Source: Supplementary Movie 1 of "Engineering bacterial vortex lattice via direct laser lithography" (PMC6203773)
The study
The authors film dense suspensions of swimming Bacillus subtilis (strain 1085; cells 5–8 µm long, 0.8 µm wide) in a hanging droplet pierced by 3D-printed vertical micropillars, and test how sparse obstacles affect collective swimming.

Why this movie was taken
It is the basic recording with small square arrays. Each array has 4 × 4 pillars, 14 µm wide and 150 µm tall. The pillar spacing increases clockwise around the field, from 50 to 130 µm in 10 µm steps. A 40 µm array (lower right) has damaged pillars and was excluded from analysis. The central area is pillar-free, so unconstrained swimming is seen in the same field. Imaging is by transmitted light at ×10 on an inverted microscope, with no fluorescent marker; grey texture is the bacterial suspension, and the regularly spaced bright spots with dark surrounds are pillars. The movie plays at real speed, at reduced resolution; no clock or scale bar is printed.

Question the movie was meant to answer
How do the bacteria move collectively between pillars at each spacing, and how does this compare with the pillar-free area?

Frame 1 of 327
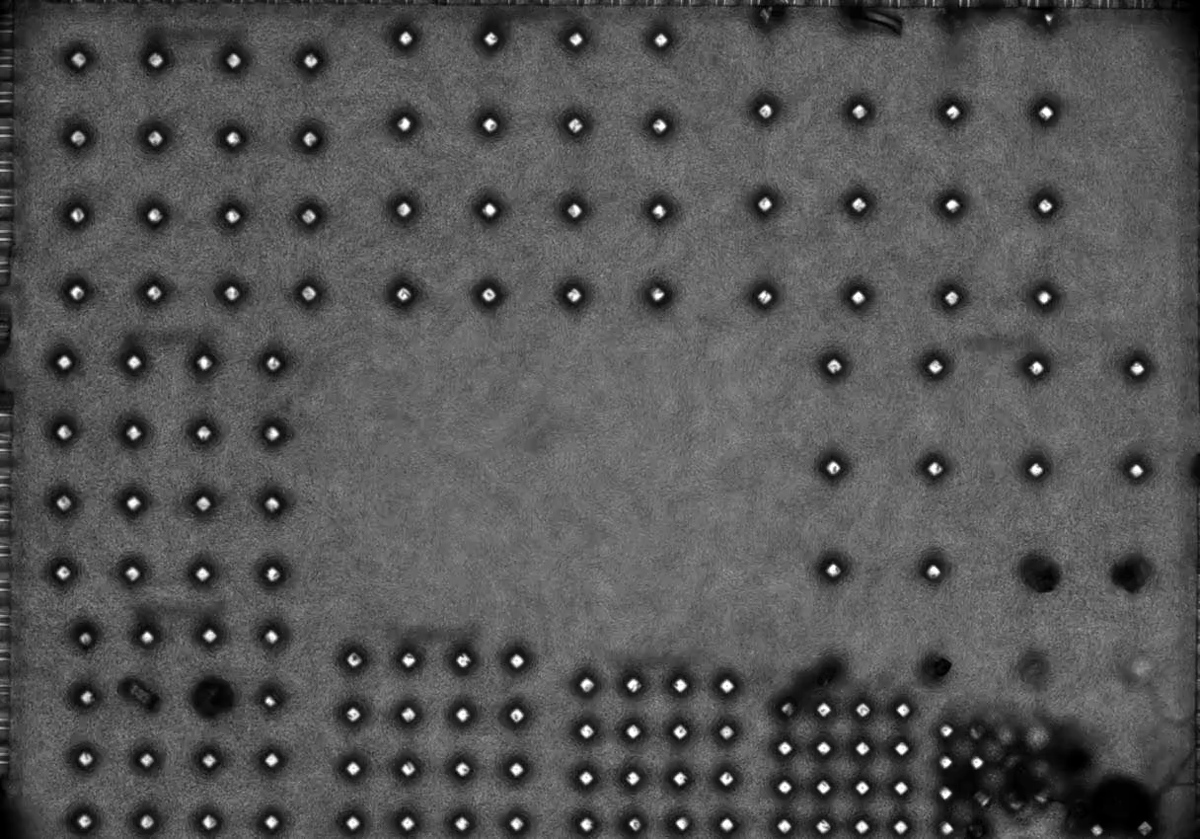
The system is a dense suspension of *Bacillus subtilis*, in which each rod swims by rotating bundled flagella, drawing on proton-motive force that respiration sustains in this aerobic droplet. Each cell pushes fluid out fore and aft and draws it in from the sides. When crowded, such rods align by collision and are carried by one another's flows; in other dense *B. subtilis* suspensions this produces bacterial turbulence, with short-lived jets and vortices many cell lengths across, moving faster than a lone swimmer.

The pillars are passive: they exclude cells, slow nearby fluid and deflect rods along their walls, while leaving most of the space open. The experiment asks whether such sparse obstacles can pin or order the vortices, presumably best when the spacing matches the vortices' natural size, with the pillar-free centre as the control.

At this moment the bacteria fill the centre and the gaps of the intact arrays as a nearly continuous, finely grained layer, with no large cell-free zones there. Faint streaky patches in the centre suggest groups of locally aligned cells, although individual rods are barely resolved. No regular vortex pattern stands out between pillars, but a single frame cannot reveal swimming direction, speed or rotation, so whether the flow is already organised remains open.

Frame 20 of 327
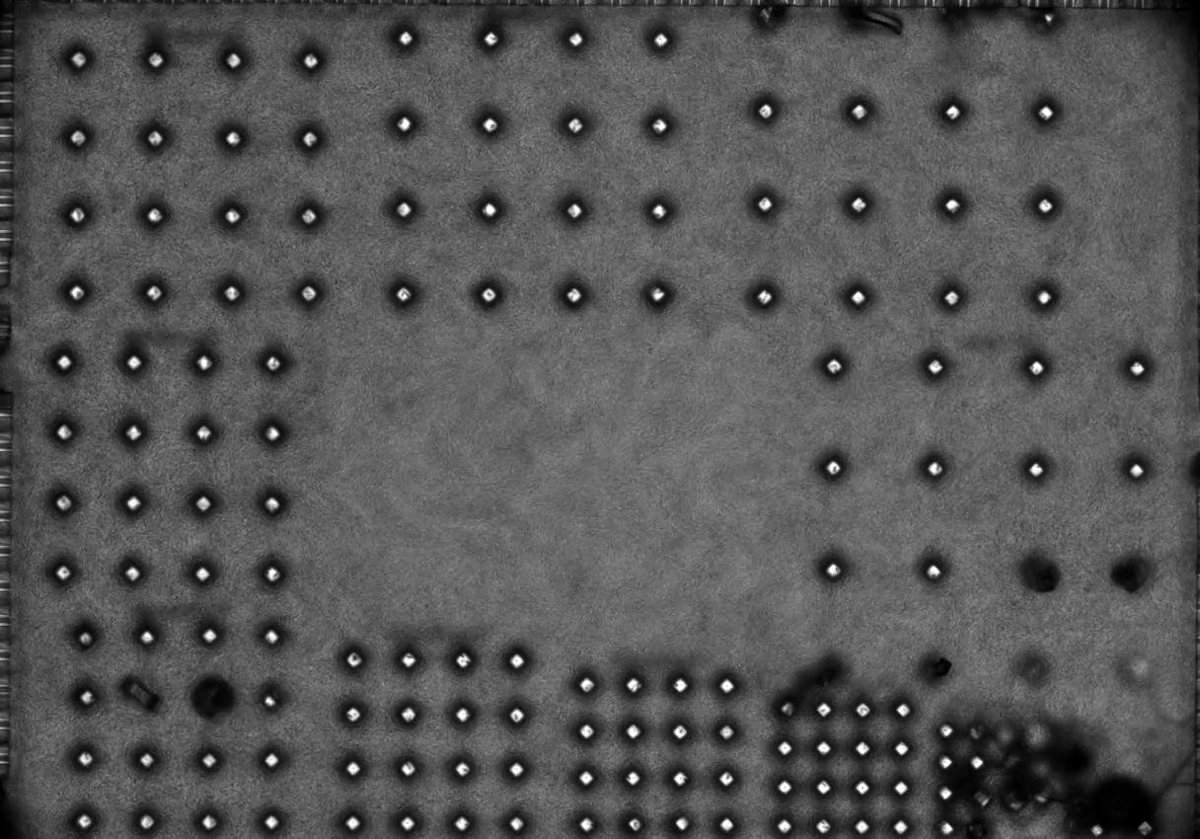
The bacteria in the pillar-free centre reorganise collectively. Long streaks form toward the lower left, where cells move together toward the narrower-spaced arrays at up to about 4 µm per frame. A dark patch near the middle first sits in almost still fluid beside faster streams, then one of these reaches it, carries it some 20 µm and draws it into an oblique band that fades. The likely cause is that dense, aligned pusher swimmers are unstable: their combined flows bend the alignment, breaking straight streams into curved jets and swirls.

Among the pillars the motion is already ordered, although the fine texture hides it. In the 70 and 80 µm arrays every gap holds one swirl, each turning opposite to its neighbours, and none changes sense here. Counter-rotation lets adjoining swirls run the same way along their shared edge, like meshed gears. In the 110–130 µm arrays three to five of the nine gaps per array change sense. In other work, bacterial vortices are typically 40–50 µm across and periodic obstacles can stabilise them into arrays [PMC11929451].

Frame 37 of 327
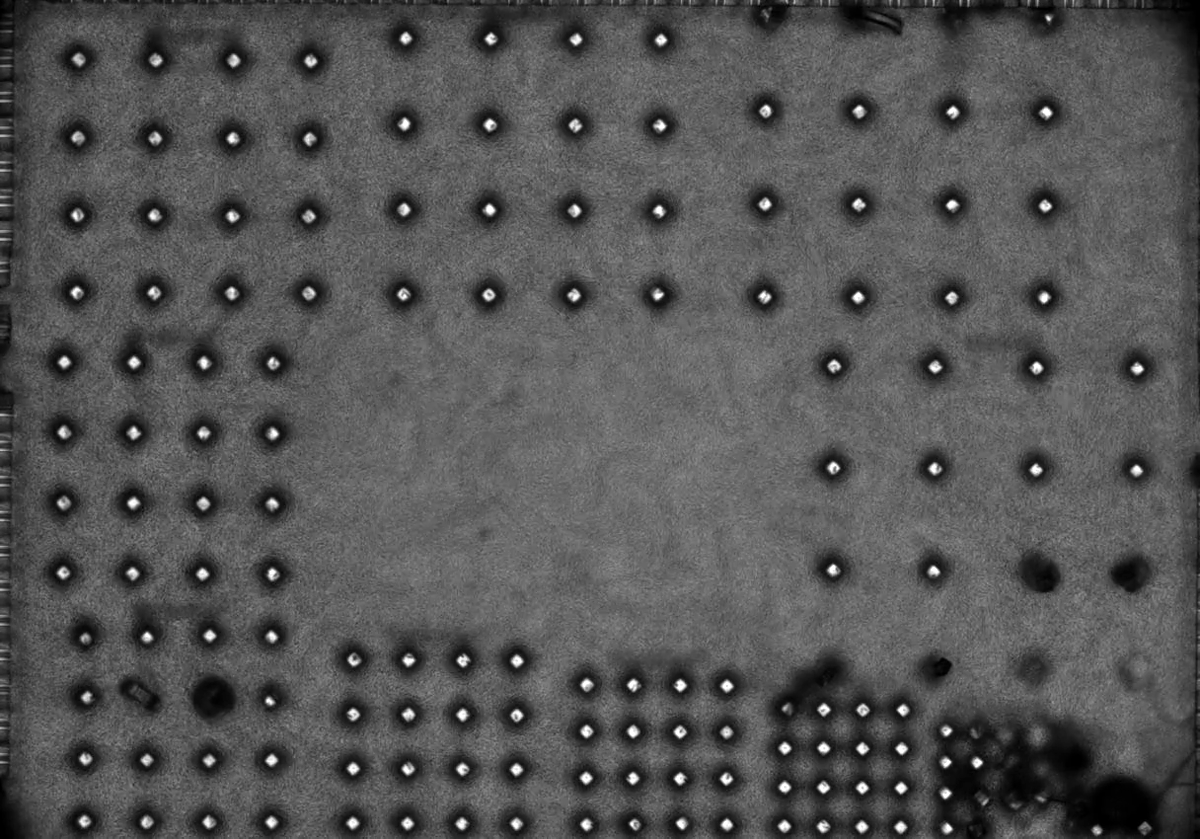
The bacteria in the pillar-free centre keep breaking up and rebuilding their aligned groups, so no stream holds its course for long. The long streaks toward the lower left persist while their stream lasts, then are largely lost as the strongest flow there turns toward the upper rows. This turnover fits the bending instability and argues against one lasting circulation.

A few compact dark patches also emerge in the left half. The smallest, low in this area, darkens while drifting about two cell lengths, no faster than the suspension around it. The flow there converges in the plane, so cells may be gathering or tilting while fluid escapes in depth; it is neither a fixed clump nor a still swirl core.

Between the pillars, the 70 and 80 µm arrays keep their alternating swirls without a single reversal, so pillars at these spacings hold rotation in place while the open streams next to them turn over. At 130 µm five of nine gaps reverse, and only about six of nine gaps at 90 µm fit an alternating pattern.

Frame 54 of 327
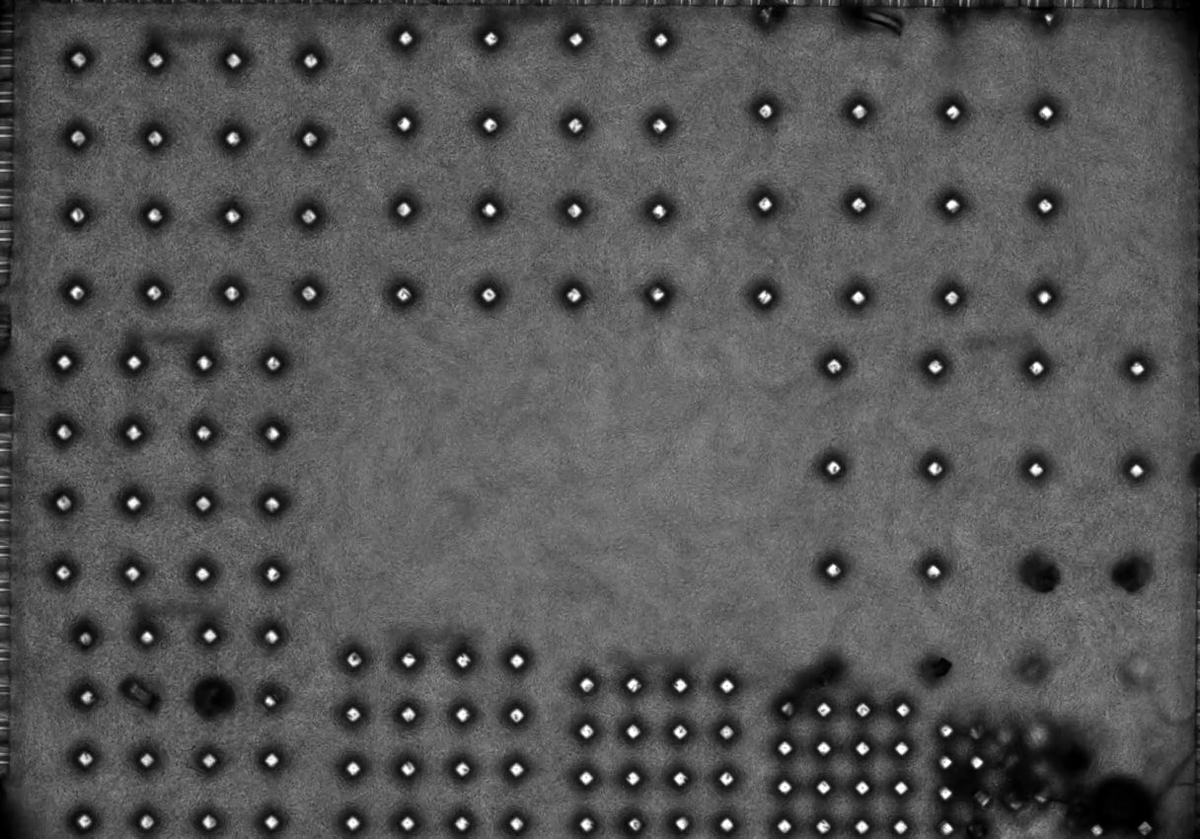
The bacteria in the pillar-free centre dissolve the compact dark patches they had formed and replace them with broader, fainter mottling. The smallest patch, low in the left half, stays distinct for about five frames, then smears out as cells around it speed up to roughly 2.5 µm per frame. Later, diffuse oblique patches appear through the centre, with a darker group to the left of its middle. Such quick loss argues against a sticky clump of cells; a passing jet probably sheared the gathered or tilted swimmers apart.

The broader mottling probably reflects neighbouring groups with different alignments or local densities, mixed by one another's flows. It does not mean faster swimming: the average speed in the open area hardly changes.

Between the pillars, the 70 and 80 µm arrays keep the same alternating rotation in every gap. By contrast seven of nine gaps at 120 µm and six at 130 µm change sense within this interval, so wide gaps let the swirls wander and reverse much as the open suspension does.

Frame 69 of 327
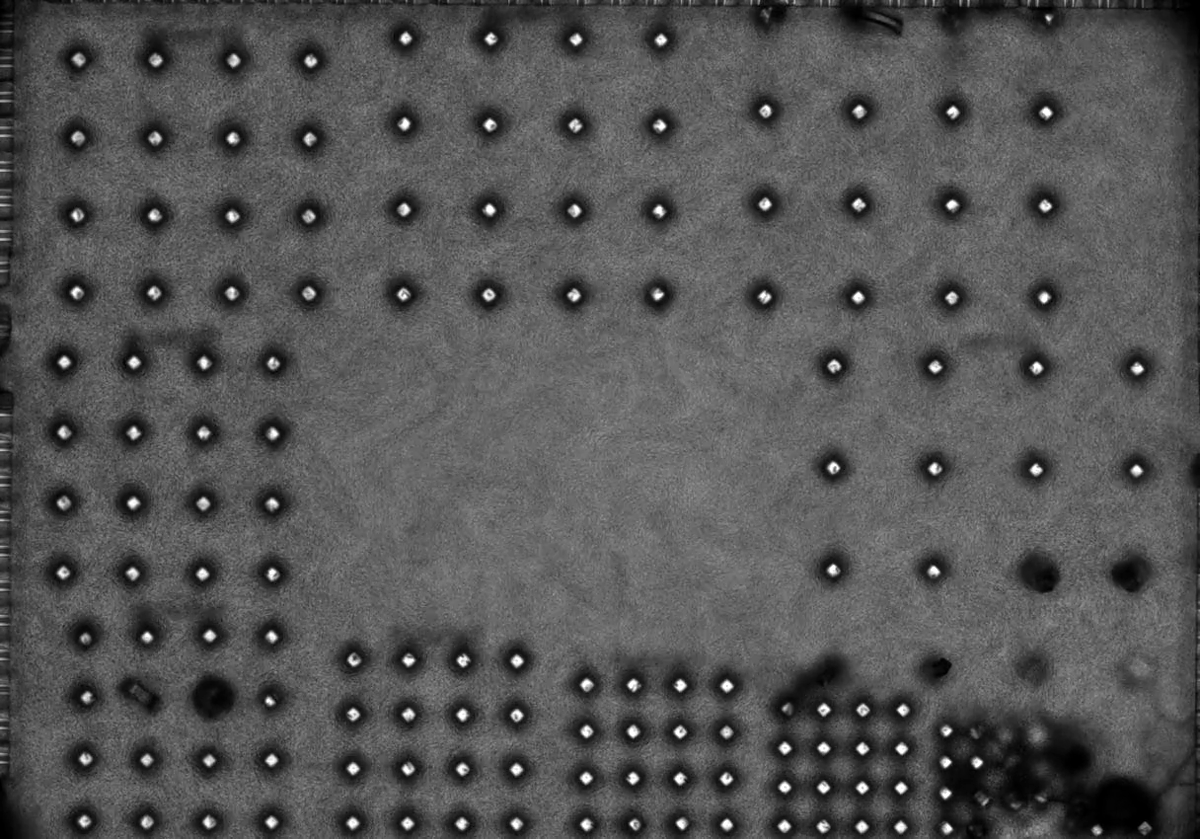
The bacteria in the pillar-free centre turn their broad mottling back into bent, aligned streams. The darker group left of the middle fades early, then curved streaks develop in the upper left around an elongated clockwise swirl: cells stream away from the left-hand arrays on the side facing the upper pillars and back toward them on the other side. Some arcs span roughly one pillar gap of the neighbouring array, so cells move together far beyond their nearest neighbours. Steric alignment probably sets the local direction, while combined flows bend it over this longer range.

A compact dark patch also forms low in the centre, drifts about four cell lengths and then lengthens along the direction in which the local flow is stretching. Strain between streams therefore probably draws this group out, though tilting cells could add to its darkness.

Between the pillars, the alternating swirls at 70 and 80 µm stay pinned. The 90 µm array comes closer to the same order, with seven or eight of its nine gaps fitting it, while gaps at 110–130 µm keep reversing.

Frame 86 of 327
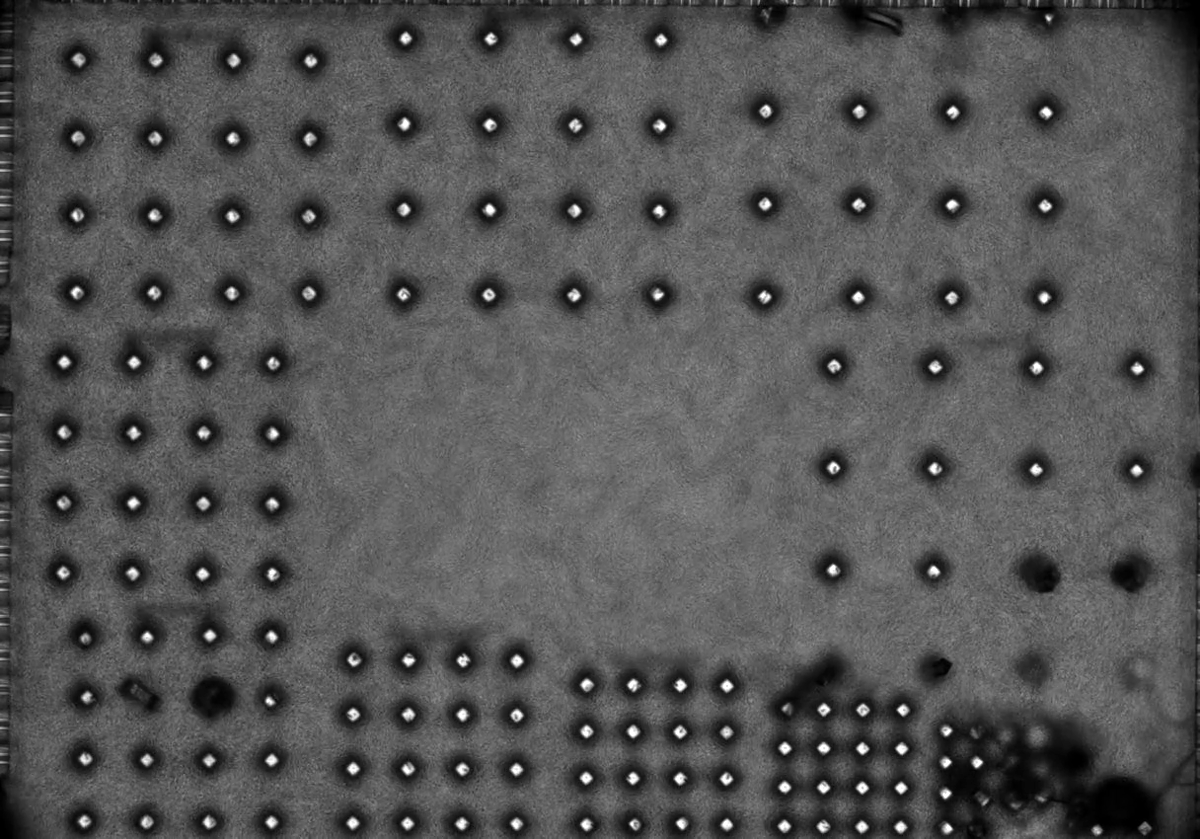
The bacteria in the pillar-free centre again lose one set of aligned streams and build another elsewhere. The curved streaks in the upper left fade within the first few frames as the two opposing streams that framed them lose more than half their speed, and the compact patch low in the centre also disperses. Broad mottling then spreads, and by the end short, bent bands are clearest in the right half, where a jet runs between a clockwise and a counterclockwise swirl.

This shift in location without an overall trend toward order or quiescence suggests a sustained, disordered state. Swimming cells probably inject energy at their own scale, collisions and shared flows gather it into larger streams, and bending and viscous drag break these up. Nothing in the open area gives a stream a preferred place to re-form.

Pillars supply such a place. In the 70 and 80 µm arrays each gap keeps its swirl and its sense of rotation throughout, whereas three gaps each at 90, 120 and 130 µm reverse.

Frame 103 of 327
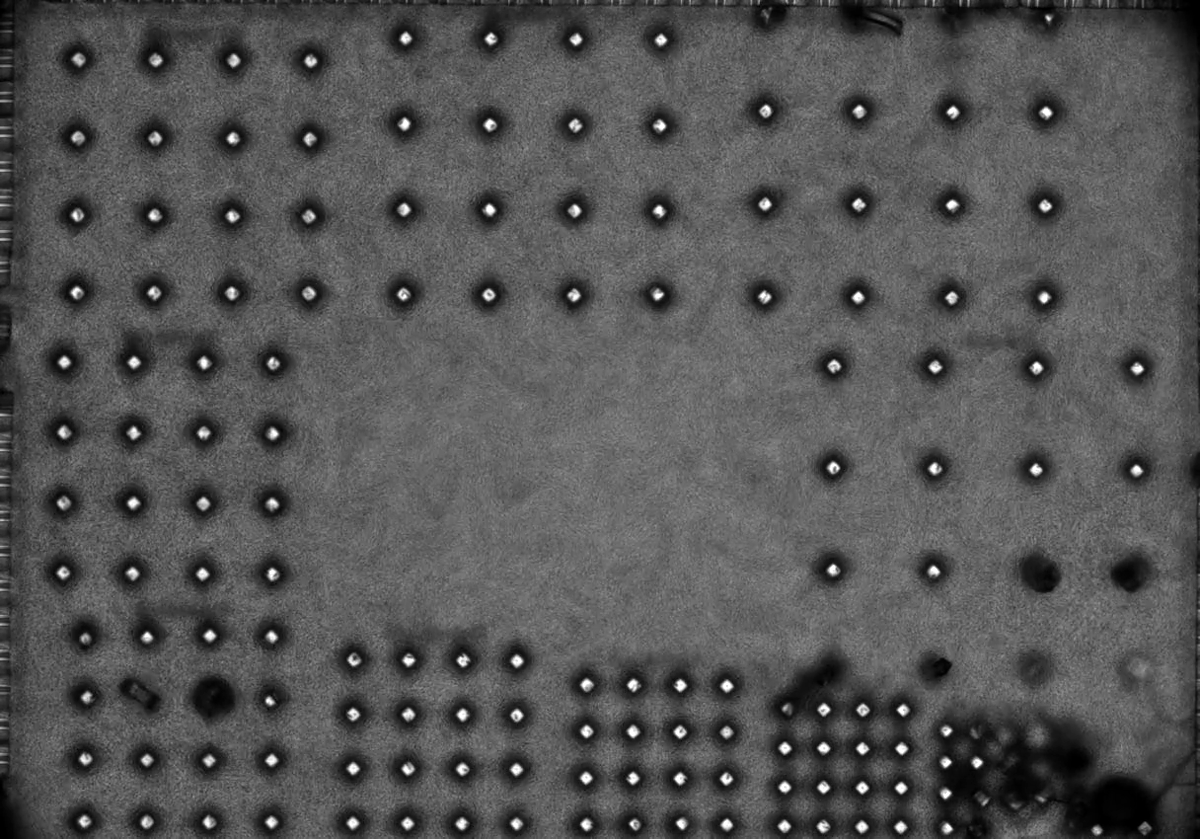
The bacteria in the pillar-free centre go through another round of stream turnover. The bent bands and a small dark patch in the right half lose contrast early. Faint oblique streaks show briefly low on the left, and by the end soft mottling and a diffuse dark group occupy the area just below and left of the middle. This group forms on the move: a stream carries it toward the left-hand arrays by about three cell lengths over the second half.

If the movie runs at an ordinary video rate, this takes well under a second. Tumbling is a decision of each cell, so independent tumbles are unlikely to erase a whole aligned group at once. Shared flow and collisions more likely reorient many cells together, although groups drifting out of focus would also fade quickly. The suspension keeps its average speed, with no sign that oxygen shortage is slowing it.

Between the pillars, the 70 and 80 µm arrays hold every swirl in its alternating sense. At 90 µm four gaps reverse and the pattern slips to about six of nine.

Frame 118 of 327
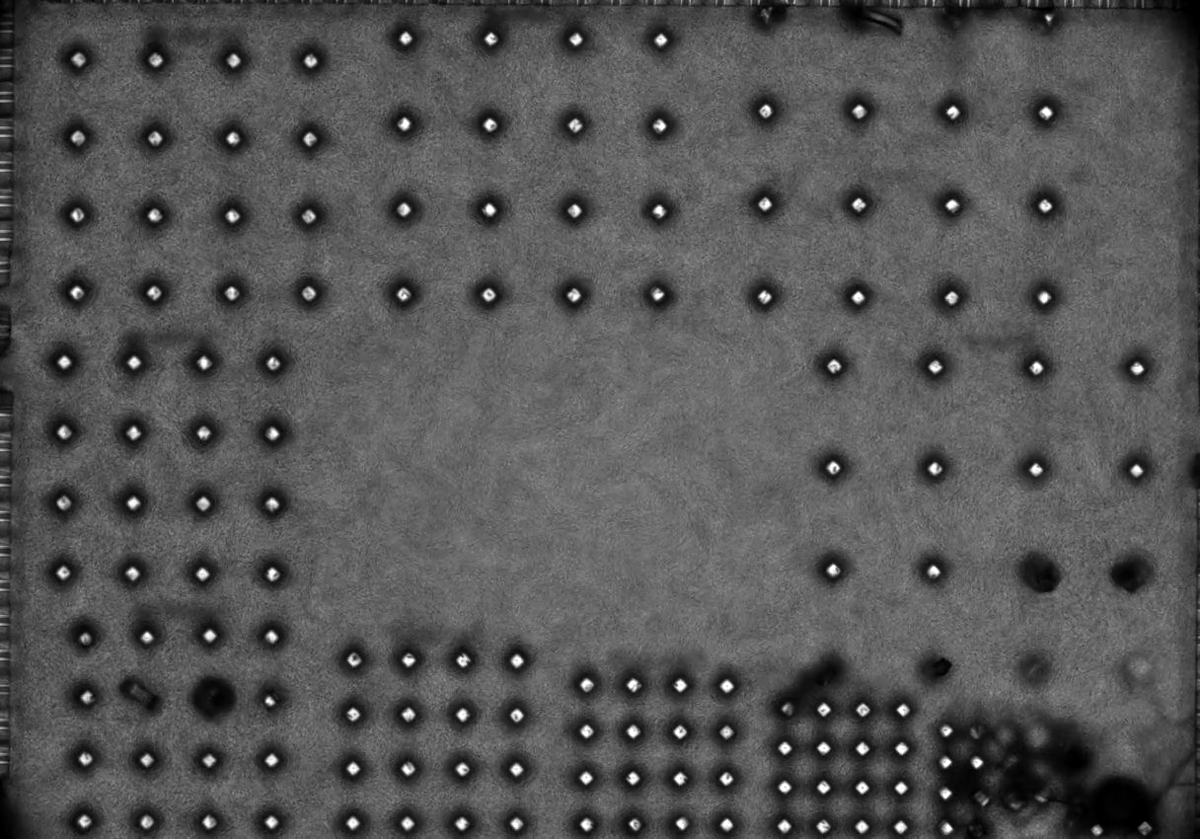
The bacteria in the pillar-free centre again swap a diffuse gathering for bent, aligned streams. The dark group below and left of the middle is dragged along by a stream of nearly 3 µm per frame and loses its outline over the first half of the interval. Short curved bands then sharpen through the middle and right half, some bending around areas about as wide as a gap in the neighbouring arrays. In the right half these arcs follow the rim of a clockwise swirl that strengthens at the same time, while those in the middle lie along a jet running toward the left-hand arrays. Both readings of an arc, swirl rim and bent jet, therefore occur.

Arcs of similar size have now formed at several sites, so the suspension probably sets its own bending length, through the balance of propulsion, alignment and drag. Pillars spaced near that length would be best placed to hold a swirl. The 70 and 80 µm arrays fit this, still holding one alternating swirl per gap, and at 90 µm eight or nine of nine gaps now join the pattern.

